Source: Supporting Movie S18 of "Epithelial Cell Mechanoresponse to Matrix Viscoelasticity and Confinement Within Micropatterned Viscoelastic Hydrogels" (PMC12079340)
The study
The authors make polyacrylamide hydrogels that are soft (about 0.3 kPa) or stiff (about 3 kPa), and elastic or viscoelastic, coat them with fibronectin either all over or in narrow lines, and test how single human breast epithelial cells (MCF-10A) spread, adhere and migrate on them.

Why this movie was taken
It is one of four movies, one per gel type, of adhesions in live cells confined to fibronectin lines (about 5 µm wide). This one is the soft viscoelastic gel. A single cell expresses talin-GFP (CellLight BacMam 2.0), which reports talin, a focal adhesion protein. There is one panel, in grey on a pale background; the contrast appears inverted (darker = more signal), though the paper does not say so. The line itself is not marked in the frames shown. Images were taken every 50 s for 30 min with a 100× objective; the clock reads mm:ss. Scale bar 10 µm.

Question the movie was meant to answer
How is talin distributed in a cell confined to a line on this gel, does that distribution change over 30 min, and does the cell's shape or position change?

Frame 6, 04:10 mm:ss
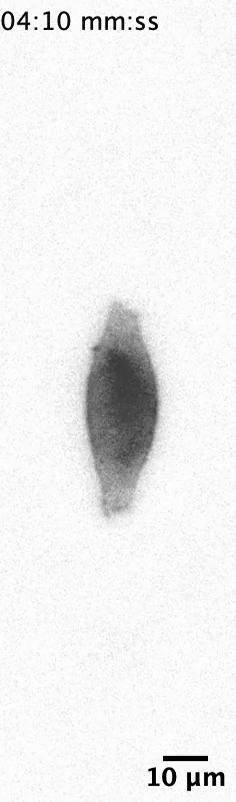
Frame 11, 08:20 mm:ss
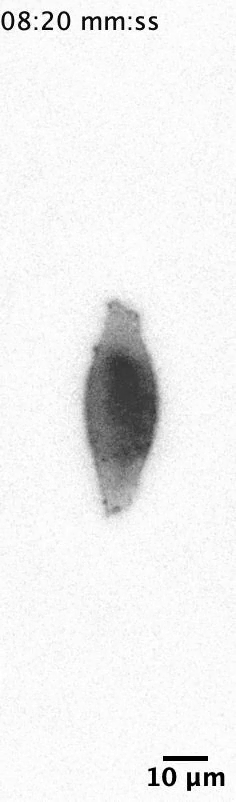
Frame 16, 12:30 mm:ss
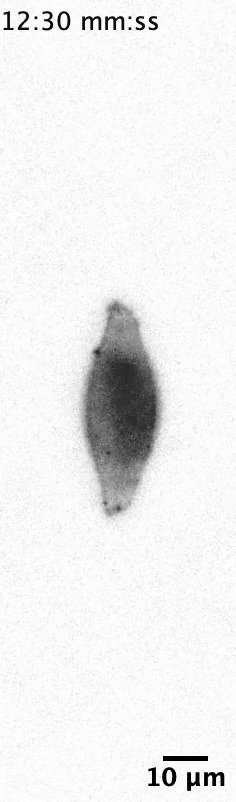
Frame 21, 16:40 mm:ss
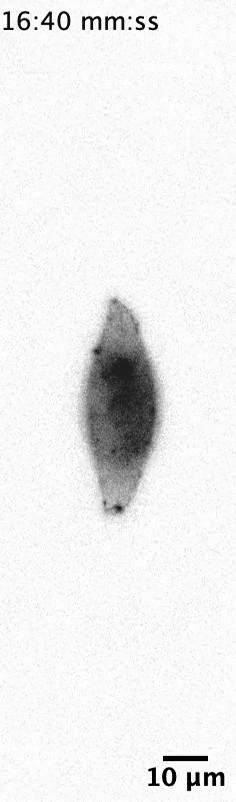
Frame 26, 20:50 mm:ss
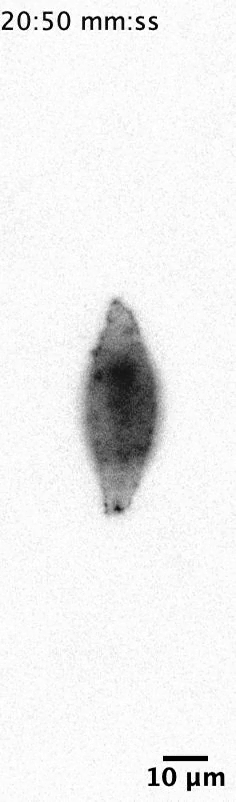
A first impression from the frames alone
Talin at one end strengthens just after a probable contact fails at the other end. Frames: the corner dot at the shoulder end shifts inward to 10:00, fades at 10:50 and is lost by 11:40. In that same 11:40 frame both dots at the opposite tip strengthen, and the end-edge dot then climbs to 15:50 while the shoulder end slopes back. Established: force across talin can expose vinculin sites and reinforce the link. Inference: losing one anchor may shift contractile load onto the other, about 45 µm away, so the durable dot could record load transfer rather than local maturation. This is a single episode and coincidence is possible. A shared focus change could explain the first joint rise, but not the later gain by one dot alone.

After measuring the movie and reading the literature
One talin contact matures; link to loss unproven
In one stationary cell on a soft gel, a talin dot at one tip doubles in contrast in about five minutes just after a small dot at the other tip briefly fades, but across the movie such fades precede a gain no more often than chance, so a transfer of load is not shown.

What the claim needs and lacks: a force or talin-tension readout, controlled release of one end, and several cells. None exists here. The timing tests that could be run do not support it, with low power, because this is one cell with one rise.

Talin couples integrins to actin, so a dot that brightens and persists usually marks a maturing contact. The first reader proposed that load moved from a failing contact to one at the opposite tip.

The sequence is seen. The top-right corner dot moves inward about 1.8 µm, peaks at 10:00 (contrast 56) and is at background, 24, by 11:40. The bottom end-edge dot goes from 46 at 10:50 to 66 at 11:40 and 101 at 15:50, while a neighbour 3 µm away rises once and returns. Display gain changed about 4%. A whole-field focus change would not raise one dot while its neighbour falls; a local height change is not excluded.

The coupling is not supported. The loss lasts about three frames before a dot is back at the site. Of 11 falls in top-end signals, 3 precede a gain at the end-edge dot, all within the same single rise; the base rate is 23%, and half of circular shifts do as well. A caveat against my reading: most of the other 8 come after the end-edge dot has reached its plateau, so a response could be hidden. Nor is the near-coincidence of the two turning points, frames 13 and 14, removed. The ends do not behave like a released anchor: the top edge advances and the bottom stays nearly fixed. All dots were already brightening while the waist blurred, consistent with a slow focal shift.

Other movies are mixed. In S17, S19 and S20, 3 of 8 falls are followed by a gain of at least 15% at the opposite end, against 1.2 expected (P about 0.09): S17 2 of 5, S19 1 of 3, S20 none to test. This leans towards coupling but is not significant, and S17 pairs are as often opposite in sign. In S19 the bottom end truly retreats about 6 µm, while top talin over cytoplasm is flat to slightly lower overall. Bleaching and a stiff gel limit that comparison.

The paper neither reports nor plots this event: it says soft-line cells lacked prominent adhesions, and Fig. 4 f, g and k show fixed vinculin and a schematic. The nearest opened paper, PMC8009661, already describes contacts that fade beside others that mature.

Seen: a local talin gain and a brief loss elsewhere, in one cell. Untested: cause and mechanism. Independence about 70%, load transfer about 7%.

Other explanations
1. Load transfer to the opposite tip: about 7%. For: order and timing; force-driven talin-dependent adhesion growth is established. S17: two of four top falls (f4, f7) are followed by +16% and +32% at the bottom; S19: one of two bottom falls (f17) by +18% at the top. Against: the other S17 top falls (f10, f25) are followed by -13% and -15%; S17 bottom fall f19 by +4%; S19 bottom fall f24 by +1% and top fall f28 by 0%; main-movie hits equal chance; neither end slips; the same-end shoulder dot shows no lasting rise. Inference only: near force balance, losing an anchor should unload the opposite end or load same-end neighbours; a 1D review reports that changes at one end need not be balanced by the other (PMC11062138), so this is not decisive.

2. Focus, tilt or local height change alone: about 15%. For: waist blurs as dots sharpen; joint rise to f13-15. Against a global change: one dot doubles while another 3 µm away falls. A height change of that edge alone is not excluded.

3. Display rescaling as whole cause: under 2%; about 4% ceiling rise against a doubling.

4. Whole-cell contractility pulse or other shared signal: about 6%. No cell shortening; other dots do not follow.

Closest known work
- PMC8009661 (opened in passages; nearest): talin, vinculin and paxillin with traction in single nascent adhesions. Non-maturing ones rise and fall over about 6-7 min; maturing ones gain signal and traction steadily. Same: divergent fates like the fading corner and persistent tip dot. Differs: other epithelial cells, unpatterned silicone gels, 2 s frames, no end-to-end coupling. What is left as new here: only an unproven coincidence in time across one line-confined cell.
- PMC12079340 (source, opened): same movie; one-sided disassembly on stiff lines; no opposite-end gain.
- PMC11062138 (opened in passages; review): similar front and rear tractions, yet changes at one end not balanced by the other (citing Hennig 2020). No talin dots.
- PMC6941913 (Hennig 2020): tried, not in the open collection; not read.
- PMC8270983 (abstract only): loading rate drives talin-dependent adhesion growth under external force.

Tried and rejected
- Earlier statement that S17 and S20 show no pairing: withdrawn. S17 has 2 of 5 falls followed by an opposite gain; S20 had no qualifying fall, so it is uninformative.
- Earlier statement that one of three sharp falls was followed by a gain: replaced. That detector missed the corner fades at f19-20 and f29-30; the wider count is 3 of 11. At higher thresholds, counting overlapping corner traces: 2 of 5 at 15 and 2 of 3 at 20, both hits being the one f13 corner event.
- Earlier statement that S19 top talin only stays flat or falls: narrowed. Overall it goes about 1.1 to 0.95 or 1.19 to 1.11 by window, with one +18% after a bottom fall.
- Display gain: rejected as the cause.
- Shared focus as sole cause: rejected for the end-edge dot, kept for the joint early rise.
- Lagged correlation of frame differences: no coupling, weak test.
- f15 corner-window maximum (34) is another point; fixed site is 24.
- First trace script failed, rerun.
- Searches for distant adhesion reinforcement returned no matching live-cell report in titles and openings shown.

